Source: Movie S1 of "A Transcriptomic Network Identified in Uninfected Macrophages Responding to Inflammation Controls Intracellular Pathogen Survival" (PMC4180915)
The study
The authors examine Kupffer cells, the resident macrophages of the liver sinusoids, in living mice and compare cells that contain the parasite with neighbouring cells that do not, using imaging and gene expression.

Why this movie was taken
It is part of the baseline description, before any infection. The liver of an anaesthetised, naive (LysM-Cre × mT/mG)F1 mouse is filmed by intravital two-photon microscopy. Green is membrane GFP in cells with LysM-Cre activity: Kupffer cells, described as large and in contact with the sinusoid lining, and also monocytes and/or neutrophils. Red shows the liver sinusoids. The small pale blue spots are not explained. Single panel, 3D rendering of z stacks (20–35 µm deep, about 2 µm steps, roughly every 15–30 s in the methods). The printed clock runs from 0 to about 15 min 50 s. One grid unit is 14.72 µm.

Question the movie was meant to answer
How do the green cells in an uninfected liver behave over time, in shape and in position, and do they all behave alike?

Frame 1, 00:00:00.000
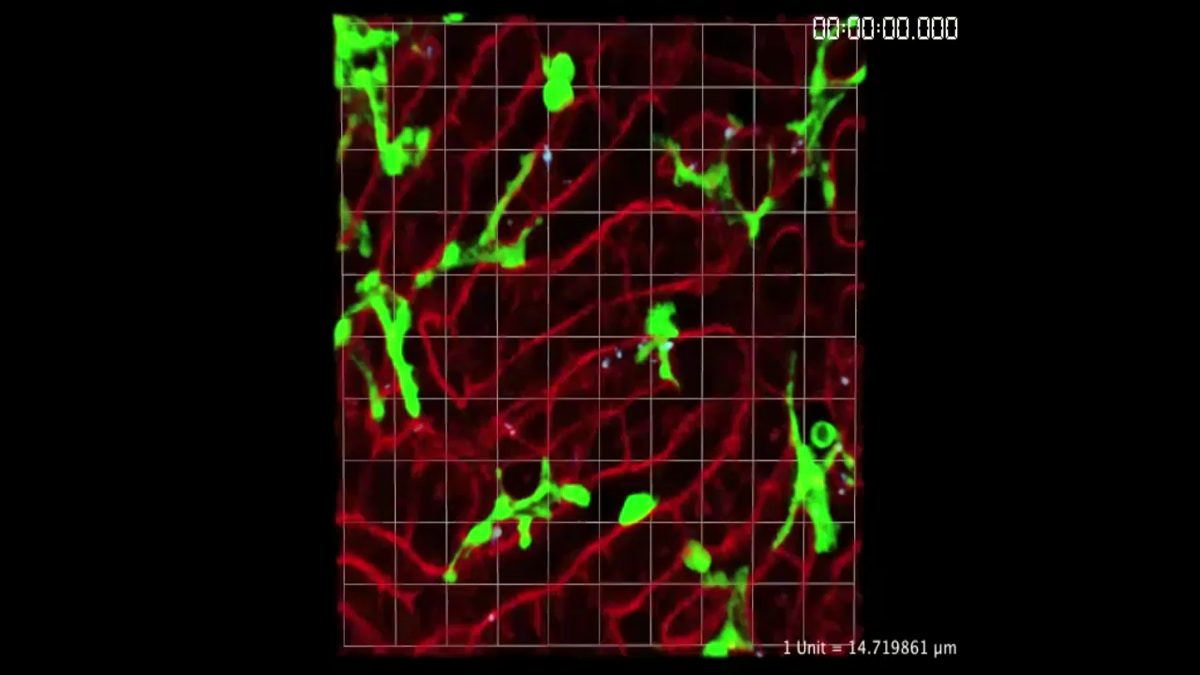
The liver's resident macrophages, the Kupffer cells, are stationed in the sinusoids, the narrow capillaries that carry blood between plates of hepatocytes. From other work, they anchor to the sinusoid lining and extend processes into the flow, where they capture microbes, particles and ageing blood cells. Monocytes and neutrophils share these vessels, but they circulate, stick briefly or crawl.

LysM-Cre switches on membrane GFP throughout this myeloid lineage, so the reporter alone cannot separate residents from visitors; shape and behaviour must. The movie asks which cells hold their place, which travel, and whether the stationary ones still remodel their processes, giving a baseline for infection.

At time zero the sinusoid network is continuous and orderly, and the dark spaces between its strands are probably mostly hepatocytes. Large, branched cells follow the vessels, several spanning about 45 µm with arms reaching along or across sinusoids, as expected of Kupffer cells. Others are compact: a smooth cell about 10 µm long lies against a sinusoid wall, two rounded bodies touch, and a small ring-like profile sits beside a branched cell. These are probably monocytes or neutrophils, although a rounded Kupffer cell or part of one could look similar. The cells are scattered without an obvious inflammatory cluster; one frame cannot show who moves.

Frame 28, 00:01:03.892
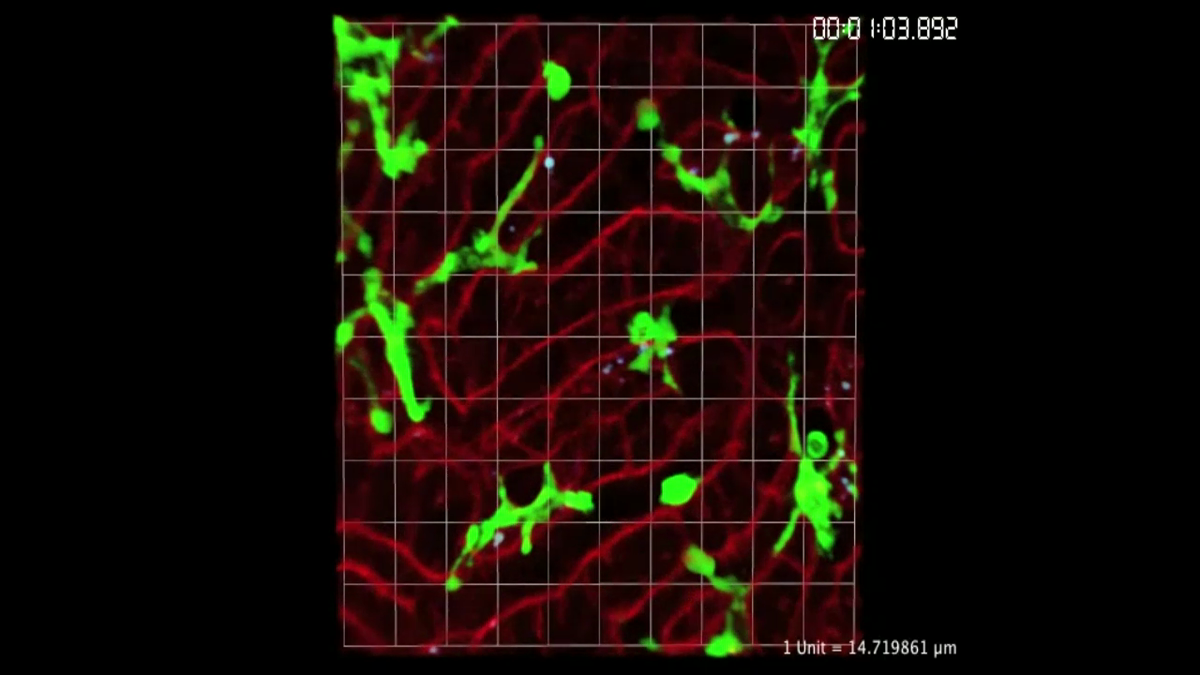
Two behaviours separate within a minute: the branched cells, probably Kupffer cells, keep their stations, while compact cells travel. The smooth compact cell crawls about 12 µm along the vascular bed. It rounds up, pushes a protrusion ahead by 34 s, stretches into two lobes, then draws its body forward and is compact again at 64 s. This cycle suggests actin-driven amoeboid crawling rather than passive carriage by blood, and the pace would suit a neutrophil or patrolling monocyte.

The touching pair becomes a single body between about 20 and 27 s. Its outline halves from one time point to the next, so one partner left, by detaching into the flow or moving out of the imaged depth, and the two did not merge. Another round cell appears at 49 s beside a branched cell, perhaps arriving by the same routes.

Staying put does not mean inactivity. The central branched cell spreads a broad lobe sideways from about 34 s while its lower processes stay in place, consistent with membrane ruffling that samples the sinusoid. The ring-like profile remains beside its branched neighbour, with no clear uptake.

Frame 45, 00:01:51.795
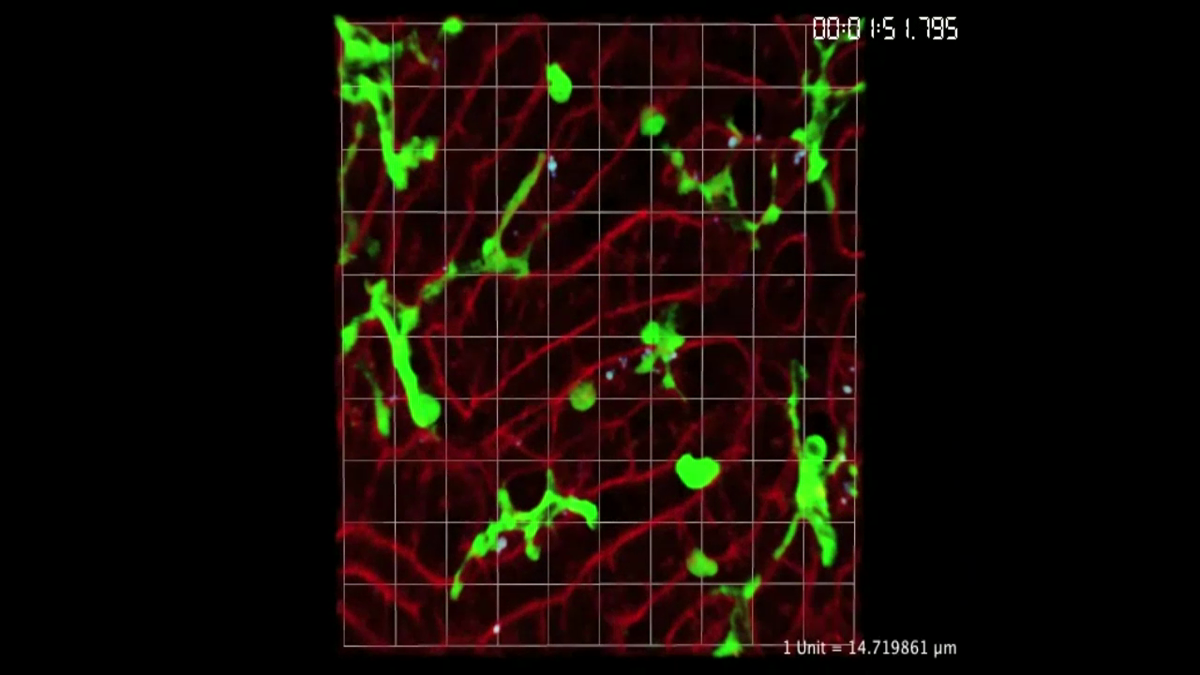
Arrest joins crawling as a second behaviour of the compact cells. A faint round cell about 8 µm wide, absent at 1:26, is lodged in the vascular bed by 1:39 and still there at 1:52. Such sudden arrival followed by holding fits a circulating monocyte or neutrophil that slowed and adhered, although entry from another depth is possible. The crawler meanwhile advances about 7 µm, passing through oval, angular and indented shapes, as expected of continuing amoeboid motility.

The branched cells still hold their stations while remodelling. The central cell's broad lobe draws into a rounder knob, so that spreading was reversible. Near the lower edge, a rounded body loses its visible bridge to a branched neighbour, suggesting either two cells parting or a retracting process. The long cell's tip swells into a bulb, by cytoplasmic flow or by a leukocyte docking there. The ring-like profile now looks continuous with its neighbour's body; this could be contact, a membrane cup or early engulfment, and uptake remains unproven.

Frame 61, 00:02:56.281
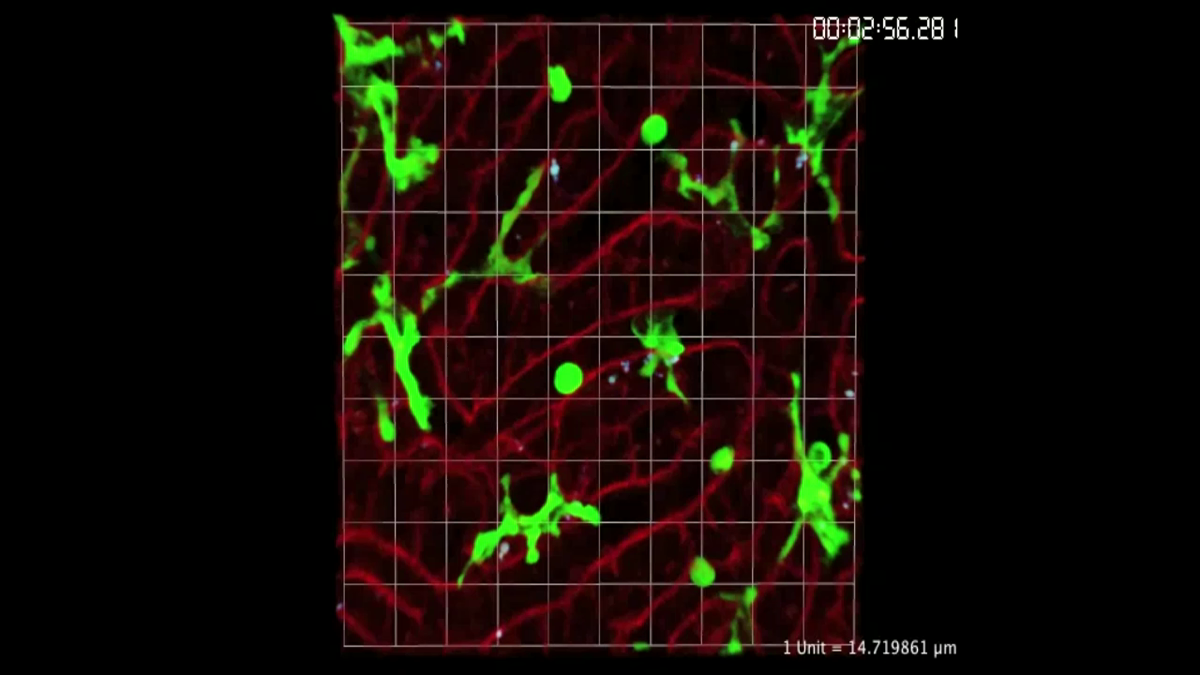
The compact cells prove to be short-stay visitors, with only some lingering. The faint round cell that had just lodged is gone by 2:04, so its arrest lasted under 40 s. At 2:30 another round profile, or the same cell returning from a different depth, appears about 8 µm away along the same sinusoid and still holds there at 2:56. Such stop-and-go behaviour suits weak, reversible adhesion to the sinusoid wall. The crawler advances about 7 µm while shrinking and dimming until 2:43, probably because its path takes it to the edge of the imaged depth; at 2:56 it is already brighter again. Two compact cells nearer the upper part of the field barely move.

The long cell's bulb persists until 2:17 and is missing by 2:30, leaving a frayed tip. That abrupt loss favours a docked leukocyte departing over cytoplasmic flow, though rapid retraction remains possible. A similar rounded bulb sits on the lower end of the right-hand branched cell at 2:43 only, probably another leukocyte touching a Kupffer cell in passing.

The branched cells keep their stations. The central cell replaces its knob with a thin, fringed fan, probably renewed membrane sampling. The ring-like profile stays pressed against the neighbouring cell body without sinking into it, so engulfment is not shown.

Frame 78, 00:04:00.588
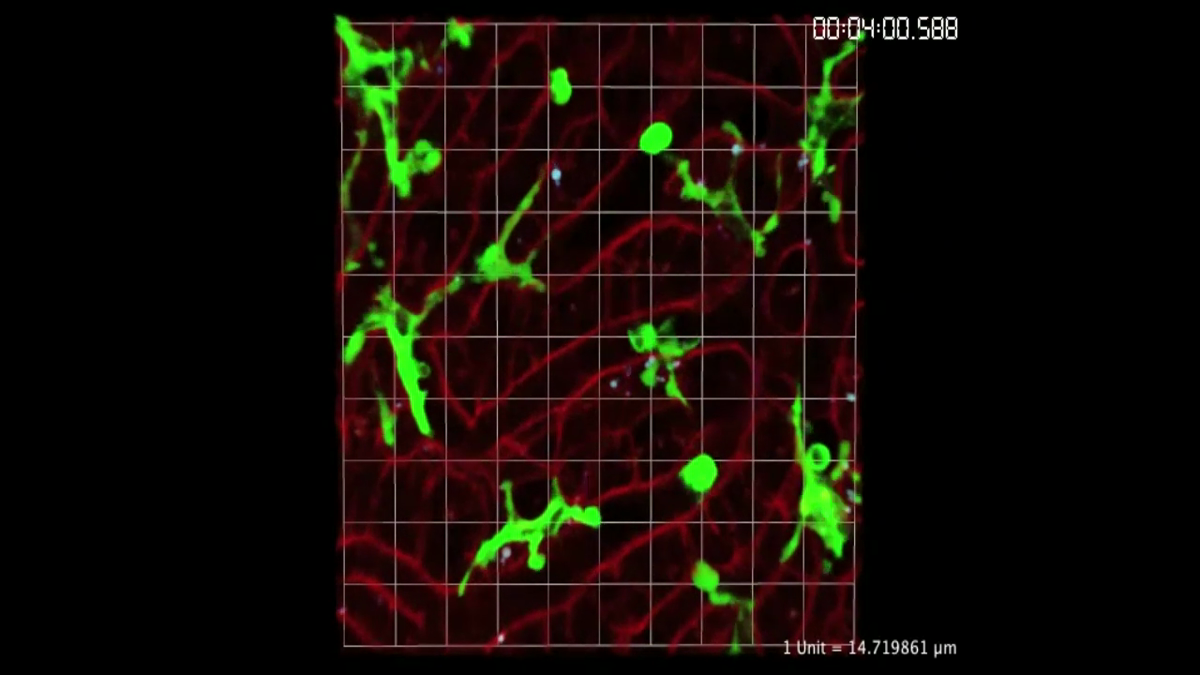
The crawler turns back, so its movement is a search of the vessel rather than a one-way passage. After its farthest point at about 2:56 it recovers its full outline and moves about 8 µm back the way it came. Such hairpin turns are known from patrolling monocytes in other vascular beds (PMC5742122), though a neutrophil is not excluded.

Other compact cells keep passing through, while the branched cells, probably Kupffer cells, keep their stations. The bright round cell left of the central branched cell holds until about 3:09, elongates at 3:22, and is gone from its site by 3:35, when a similar cell touches the central one about 20 µm away. If it is the same cell, that jump is faster than typical crawling and fits detachment and carriage or rolling in flow. By 3:47 it has left, and the central cell's contacted side is fan-like, then cupped; uptake is not shown. Two upper compact cells stay almost in place while changing shape.

The branched cells also make contacts. The arm of the Y-shaped cell, until now separated by a gap from the long left cell, meets it by 3:47. Near the lower edge, the bridge between rounded body and branched neighbour re-forms from 3:35, favouring a retractable process. A small ring appears on the long left cell's flank, possibly a membrane ruffle or cup.

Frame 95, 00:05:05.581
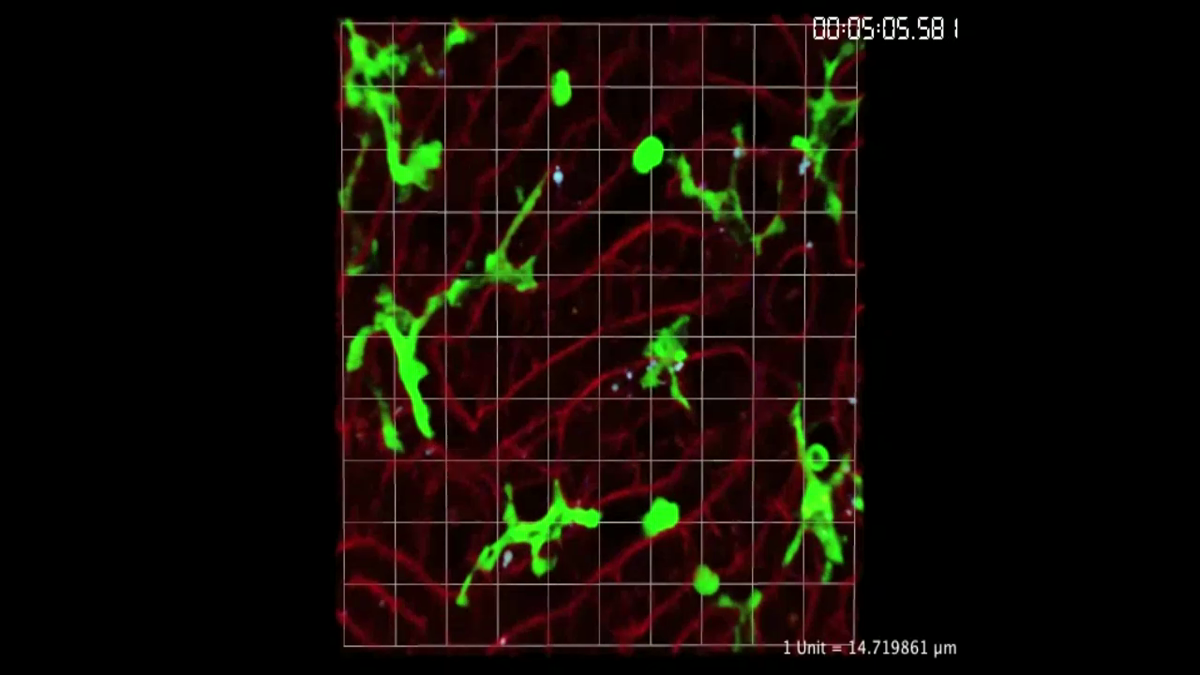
The lower crawler shows the clearest sustained migration so far, while the branched cells keep their stations. It advances about 14 µm in 65 s, continuing back along the stretch it had crossed in the first minutes. It turns from round to angular, stretches along its path at 4:40–4:53, then shortens. Steady progress with this deformation fits actin-driven crawling on the sinusoid wall, and about 13 µm/min lies within the 9–17 µm/min reported for patrolling monocytes in small vessels (PMC5742122). It approaches a branched cell without touching it.

The other compact cells differ: the topmost stays put, while the one beside the upper branched cell shifts only about 4–5 µm. That cell broadens into lobes at 4:40 and is single again by 4:53, from a brief protrusion or, since so much outline is added and lost, more probably a passing leukocyte.

The central cell's cupped knob gives way to an upward fan, again rearranging membrane without relocating. The long left cell's small ring becomes a solid bump, fitting a ruffle or closing cup; no cargo is visible. The bridge near the lower edge thins again, supporting reversible contact. The larger ring beside the right-hand branched cell persists, so it is no fleeting ruffle, but uptake remains unproven.

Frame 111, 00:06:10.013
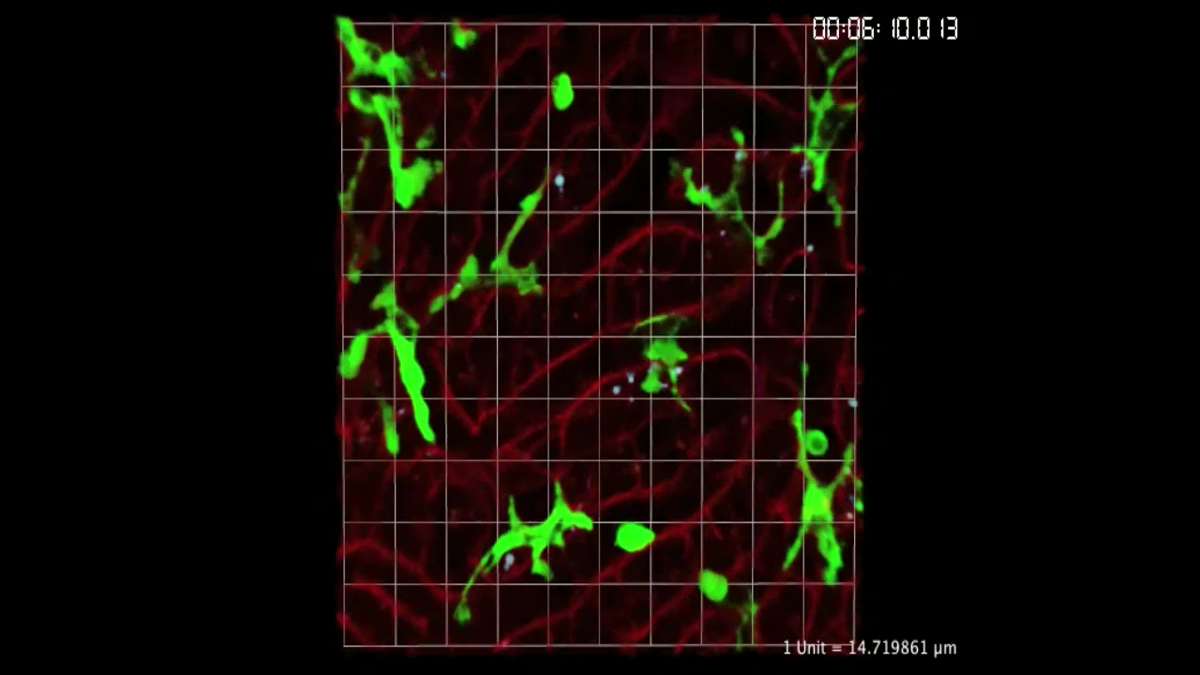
The sinusoid's compact visitors leave in different ways. The round cell beside the upper branched cell, long nearly stationary, shifts about 9 µm by 5:18 and is gone by 5:31. That abrupt release after minutes of holding suggests lost adhesion and carriage in blood, though movement out of depth is possible. The lower crawler instead advances about 9 µm over the whole interval and ends within about 5 µm of where it started at time zero, having travelled out and back along one route. The second lobe it bears at 5:57 is present at no other time and adds nearly half to its outline, so it is more likely another round cell brushing past than a protrusion. The topmost cell stays put.

The branched cells, probably Kupffer cells, remodel in place. The strand joining the long left cell to the Y-shaped cell breaks by about 5:44–5:57, about two minutes after it formed, leaving a blunt end and an upright lobe. This fits contact between two cells being withdrawn, although one thin process could have dimmed. The long cell's flank bump flattens, favouring a transient ruffle. The central cell's fan becomes cupped, then raises a thin arc. The right-hand ring shifts about 4 µm away from the cell body, further weakening the engulfment reading.

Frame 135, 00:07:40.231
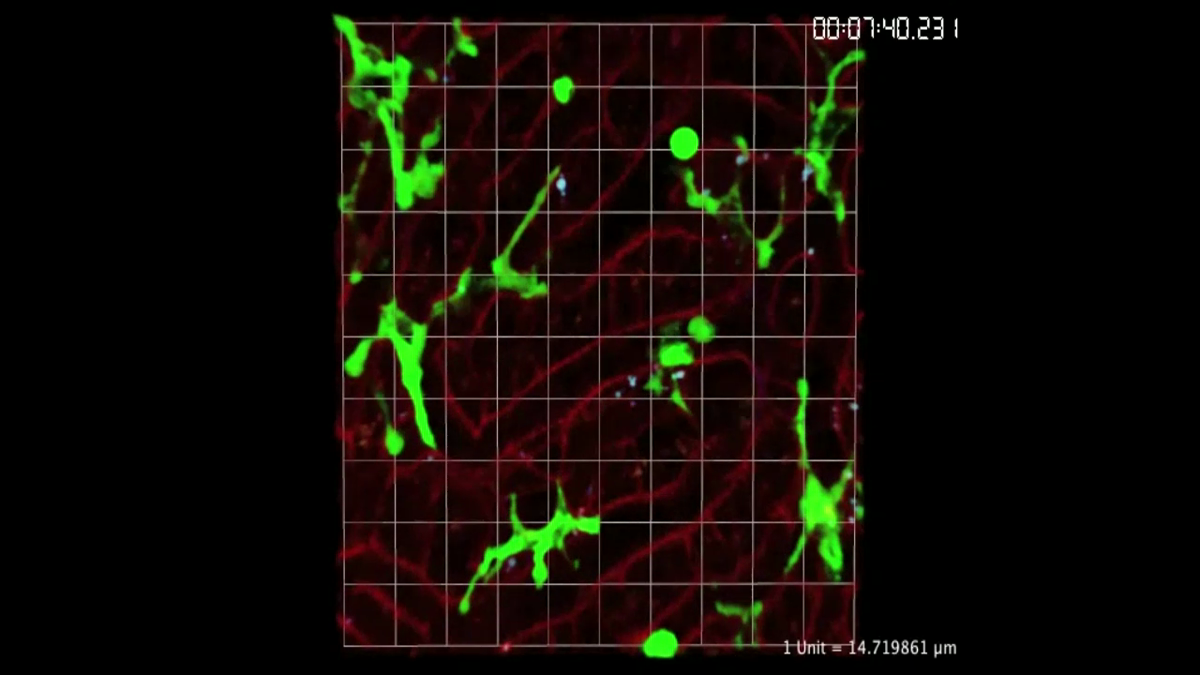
The visiting leukocytes turn over quickly, while the branched cells, probably Kupffer cells, keep their stations. The crawler and the rounded body beside the lower branched cell move slowly until 6:35; by 6:48 the first has apparently jumped about 12 µm and turned ragged, and the second has moved about 8 µm. The ragged one is gone by 7:01, when the other appears to have covered another 13 µm to the right-hand branched cell; by 7:14 it too has gone. The rounded body had held its site since time zero, so its departure shows that it was a separate adherent cell that its neighbour's process had been touching. Its acceleration suggests weakening adhesion and perhaps rolling, more than steady crawling. A dim, hollow body also stops for under 40 s at 6:35, near the sinusoid site where a round cell had lodged at 1:39. New round cells appear at the lower edge by 6:22, beside the central cell by 7:01 and near the upper-right branched cell at 7:40. The topmost cell stays put.

The ring-like profile, present since time zero, vanishes by 6:48 without a comparable ring inside its branched neighbour. It was probably a separate, loosely held cell that left, though movement out of depth is possible.

The central cell extends its thin arc until 6:35, then withdraws it into a compact lobe. The strand between the Y-shaped and long left cells rejoins at 6:48–7:14 and then thins.

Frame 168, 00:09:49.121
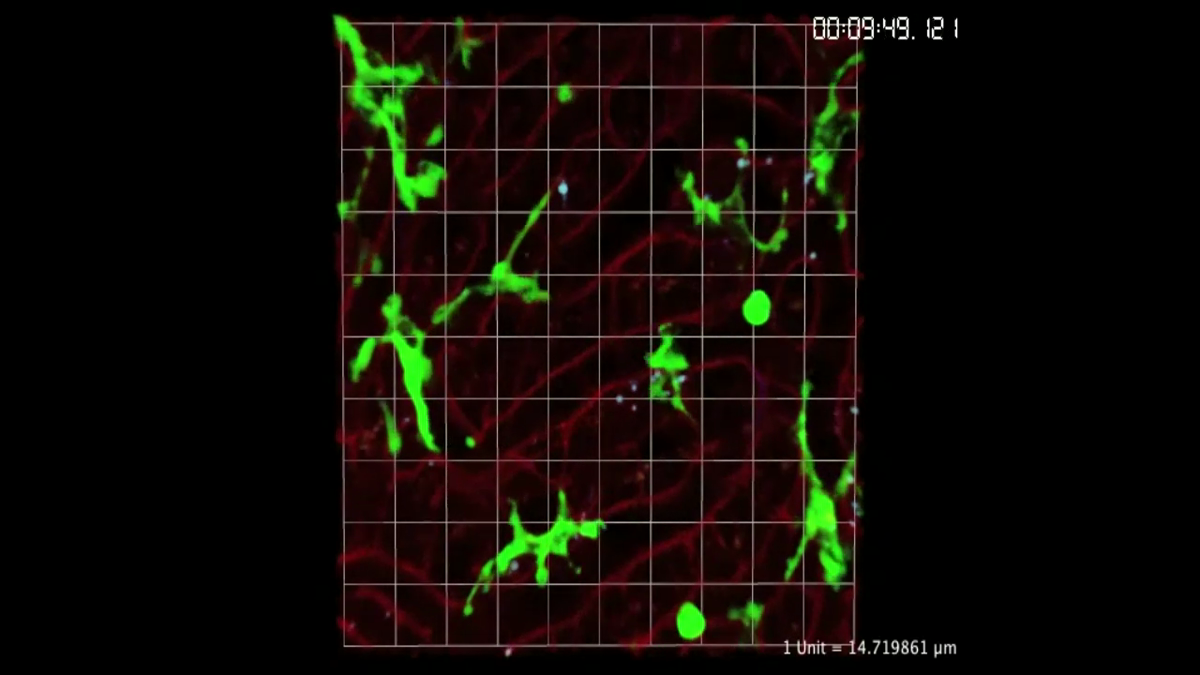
The round visitors again bind, let go and bind again, while the branched cells, probably Kupffer cells, keep their stations. The cell touching the central branched cell shifts about 15 µm by 8:06, then brightens and holds almost still from 8:19. If it is the same cell, the jump and abrupt halt suggest detachment, brief carriage or rolling, and renewed adhesion. The cell near the upper-right branched cell creeps about 9 µm, mostly just before 8:31, and is gone by 8:44, so it stayed about a minute. The lower-edge cell rests until 8:44, then travels about 11 µm, speeding up late, a pace that fits crawling. The topmost cell shrinks to about a third of its outline and dims in place, probably as it or the surrounding tissue slips out of the imaged depth.

After the contact ends, the central cell raises an empty, thin-rimmed cup on its opposite side, which collapses into a ruffled lobe by 8:44, probably membrane sampling with no visible cargo. The upper-right cell folds its blunt foot sideways into a smooth hook, and the bright part of the Y-shaped cell's long process shortens about 5 µm: arms are adjusted, but the cells do not migrate.

